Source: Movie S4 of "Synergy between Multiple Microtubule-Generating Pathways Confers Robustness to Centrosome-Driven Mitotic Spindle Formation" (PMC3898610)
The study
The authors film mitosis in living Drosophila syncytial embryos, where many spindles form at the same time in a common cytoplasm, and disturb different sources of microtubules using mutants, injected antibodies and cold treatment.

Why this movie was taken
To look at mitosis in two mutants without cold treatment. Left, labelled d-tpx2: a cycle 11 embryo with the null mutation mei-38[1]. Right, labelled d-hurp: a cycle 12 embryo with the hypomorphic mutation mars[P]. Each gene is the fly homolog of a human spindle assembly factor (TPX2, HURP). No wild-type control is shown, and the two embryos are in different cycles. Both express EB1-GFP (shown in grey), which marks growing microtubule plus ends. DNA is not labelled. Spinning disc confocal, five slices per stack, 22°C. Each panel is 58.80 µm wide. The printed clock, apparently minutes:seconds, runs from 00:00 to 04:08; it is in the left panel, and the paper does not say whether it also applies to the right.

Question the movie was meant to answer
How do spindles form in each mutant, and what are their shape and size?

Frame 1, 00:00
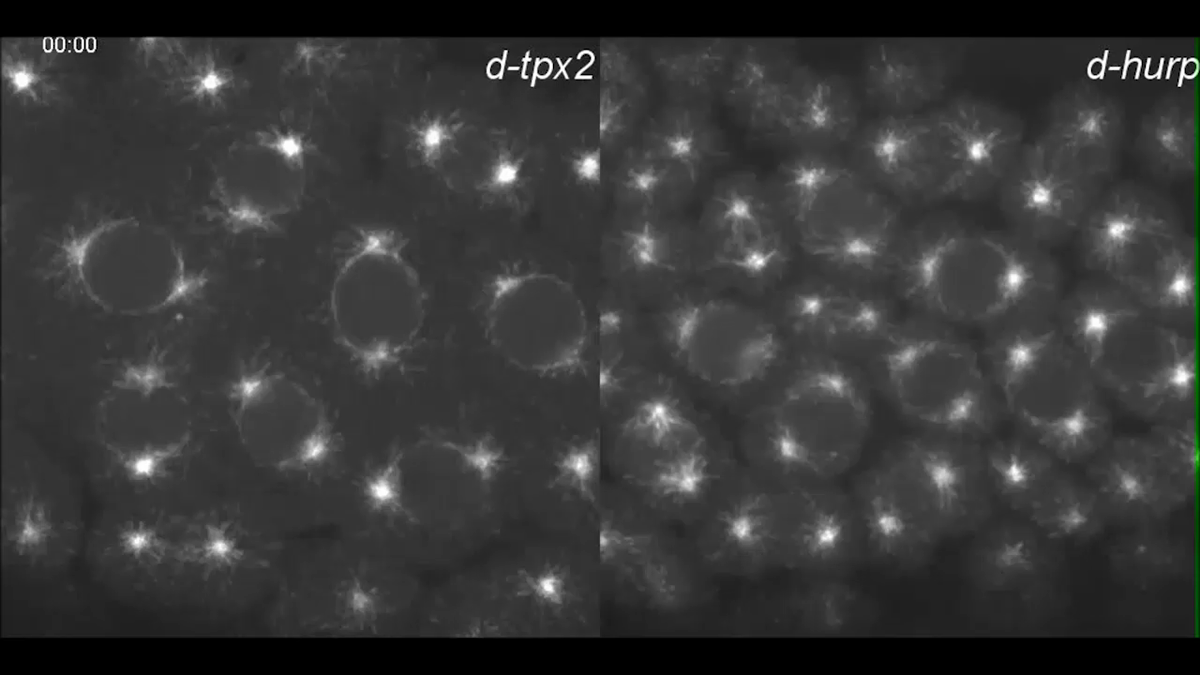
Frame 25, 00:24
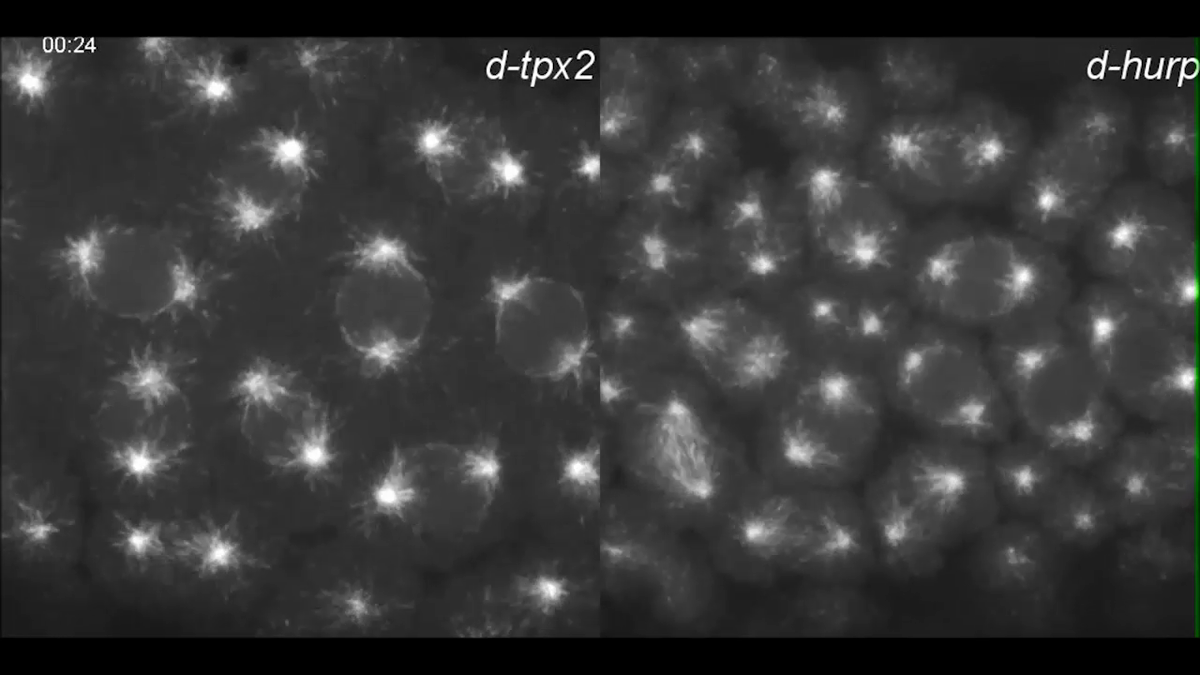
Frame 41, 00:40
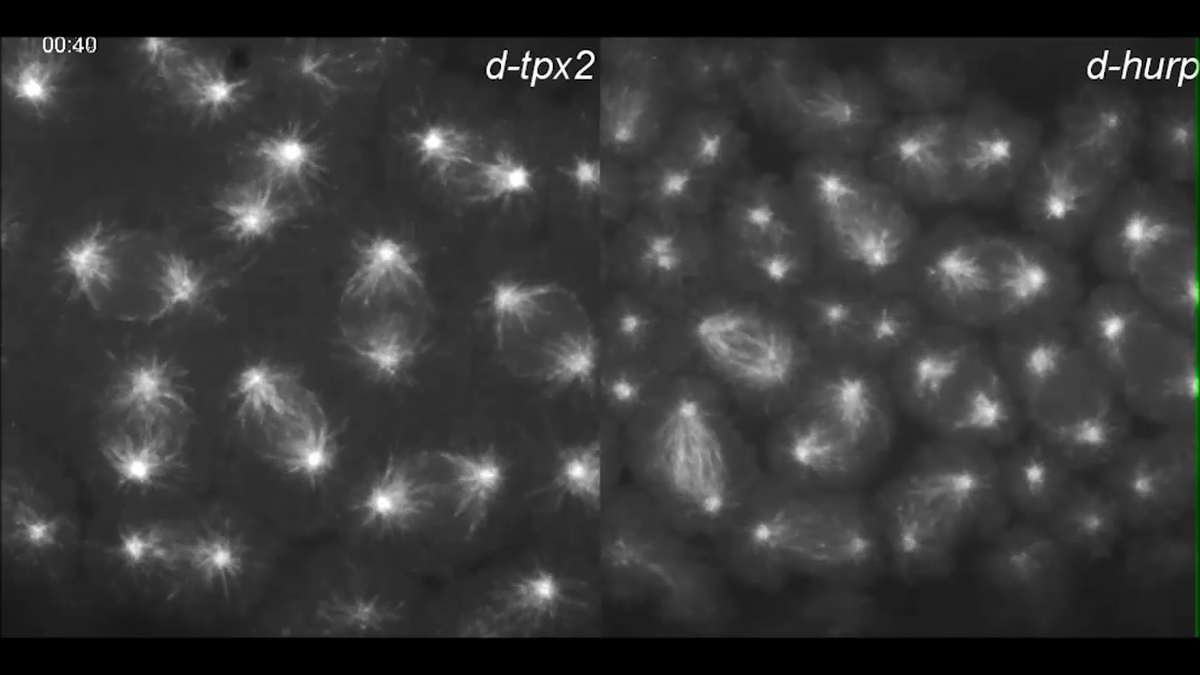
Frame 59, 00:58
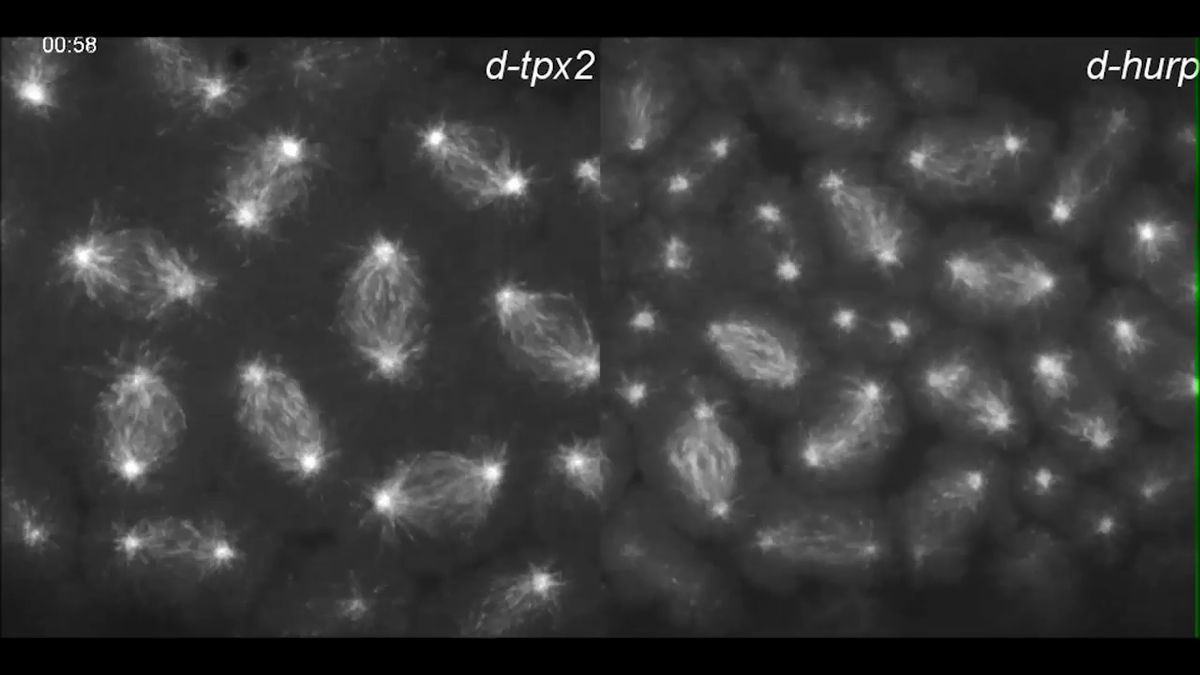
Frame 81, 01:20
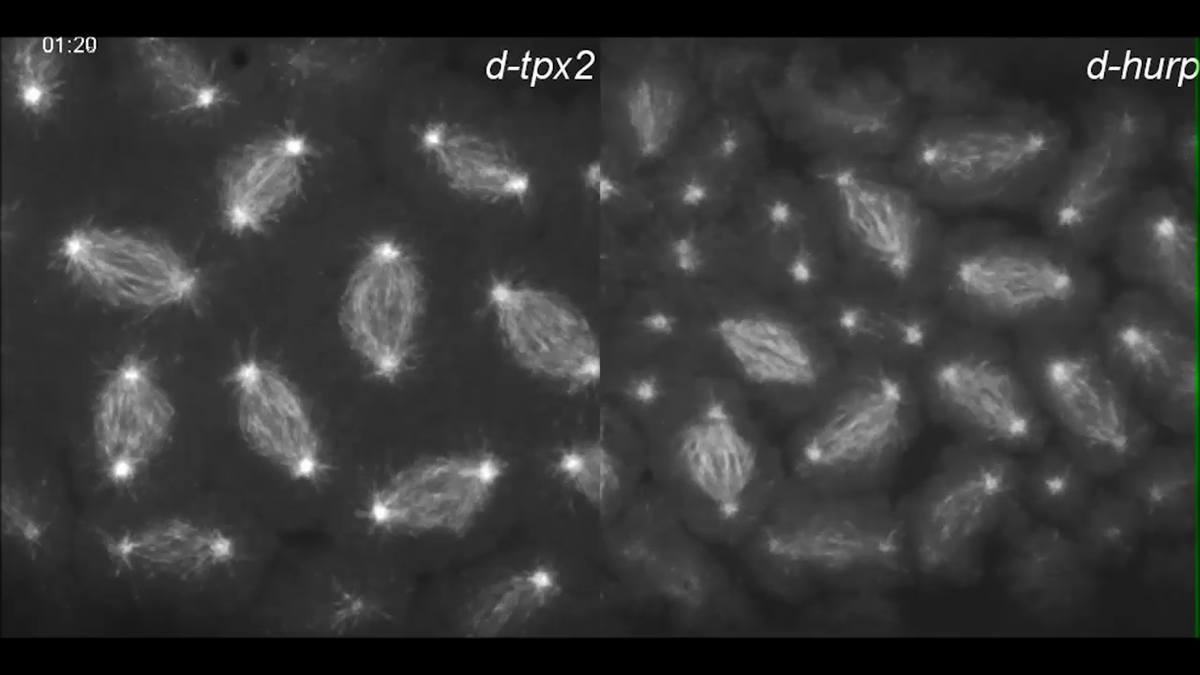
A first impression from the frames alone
Persistent centrosomes never gain a spindle, although equally faint pairs in d-tpx2 do. Seen: several compact EB1-GFP foci with no clear nucleus at frame 1 are still present at 249 with no lasting spindle. The d-tpx2 panel offers a useful comparison. Two of its pairs also lack a clear round nucleus at the start (lower left and top right), yet both are joined by spindle fibres by about frames 50-57. A nucleus slightly out of focus therefore does not by itself hide a spindle. Inference: the d-hurp centrosomes probably have no nucleus within reach, through nuclear loss after a failed earlier division or through detachment as reported for mars null embryos. A hypomorph showing this without cold treatment would be informative.

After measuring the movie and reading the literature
Centrosomes without nuclei in a d-hurp mutant embryo
In one fly embryo with reduced HURP, 9 of about 39 visible centrosomes sit between the spindles and never build one, which the authors' own movie legend already reports as pairs that lost their nucleus after earlier faulty divisions.

What could not be tested comes first: DNA is not labelled, the stack is shallow, the previous division is not filmed and there is no matched control. The cause is therefore inferred.

In a syncytial fly embryo each nucleus carries two centrosomes, and when its envelope breaks down they build a spindle across the nuclear space. In the d-hurp panel 9 of about 39 visible centrosomes do not. They form three clear pairs (A, B, C), a possible pair at the left edge (E) and a focus, D. None has a round nucleus at the start or a lasting spindle later. A further possible pair, F, is uncertain.

EB1 signal midway between the foci of A, B and C falls to 12, 8 and 6 above background by frame 112, where empty cytoplasm gives about 0 to 9. Five of five pairs that visibly form spindles, including two dim ones in the same embryo, give 51 to 85. The three pairs are also closer together, 5.1 to 5.6 µm against 6.8 to 8.7 µm in ten nucleus-bearing pairs.

Some measurements narrow the claim. The d-tpx2 pairs are brighter, so 'equally faint' is wrong. Two of eight measured foci are within noise at the end. Pair A briefly has a thin fibre cage, so not every pair lacks fibres throughout.

The likeliest explanation is nuclear fall-in: after a faulty division the nucleus sinks and its centrosomes stay at the surface. The first reader's alternative, detachment as in the mars null, keeps some weight, because in the cold-treated d-hurp movie a focus separates from its spindle. It is less likely here because most free foci are paired. A nucleus below the stack is possible, especially for F.

Other movies do not settle the rate. No persistent free pair was noticed in three opened, but two single foci near the wild-type edges also lacked a visible spindle, and a published control contained centrosomes without DNA.

The source paper already reports this: the Movie S4 legend describes nucleus-less centrosomal pairs as a sign of nuclear fall-in, and Figure 3B shows them. Figures S1 and S2 do not count them. Only the count and measurements are additional. The observation is real but already in print for this very movie.

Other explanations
1. Centrosomes detached from nuclei or spindles still present, as in mars91 null embryos: about 0.10. For: in mmc6 one focus that caps a spindle at frames 240-300 lies apart from it at 360-400, so detachment can happen in this mutant, at least after cold. Against: 6 to 8 of the 9 free foci are in pairs (A, B, C, possibly E), and neighbouring d-hurp spindles mostly show foci at both ends at frame 71, though weakly at the lower end of one; those spindles were picked as pairs, so this is weak. 2. A nucleus or spindle just below the slices: about 0.06. For: shallow stack, pair A's cage. Against: close spacing; dim pairs G and T in the same embryo still show spindles. F (7.5 µm, embryo edge) may be this. 3. Extra or free-replicating centrosomes never attached to a nucleus: about 0.02; not tested. 4. Bleaching or compression artefact: rejected, since the foci are comparable to spindle poles in brightness at the start. Whether the mutation raises the rate cannot be told from one embryo without a matched control.

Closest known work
PMC3898610 (source; passages, Figure 3, supplement opened): same movie, same observation, same explanation, not counted. Only the count, spacing and midpoint numbers here are additional. PMC3617137 (passages opened): mars91 null embryos, centrosomes dissociating from spindle and nuclear envelope, more asters; differs in allele and mechanism. PMC4051582 (passages opened): luna embryos, centrosomes at the periphery after DNA is gone; a white control also had 12 such centrosomes in two areas, so some occur without the mutation. PMC5004617 (passages opened): nuclear fallout in Bsg25D null embryos. PMC10153138 (search result only): nuclear fallout after Btsz loss.

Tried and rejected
Automatic tracking of spindle poles failed late for G, S and tpxL; late values dropped. Automatic peak counts after frame 1 were not used as totals, because spindle fibres are picked up as foci (69 and 96 peaks). Brightness matching of free pairs to the d-tpx2 pairs was rejected, since embryo, cycle and display scaling differ. The claim that every focus lasts to frame 249 was narrowed.

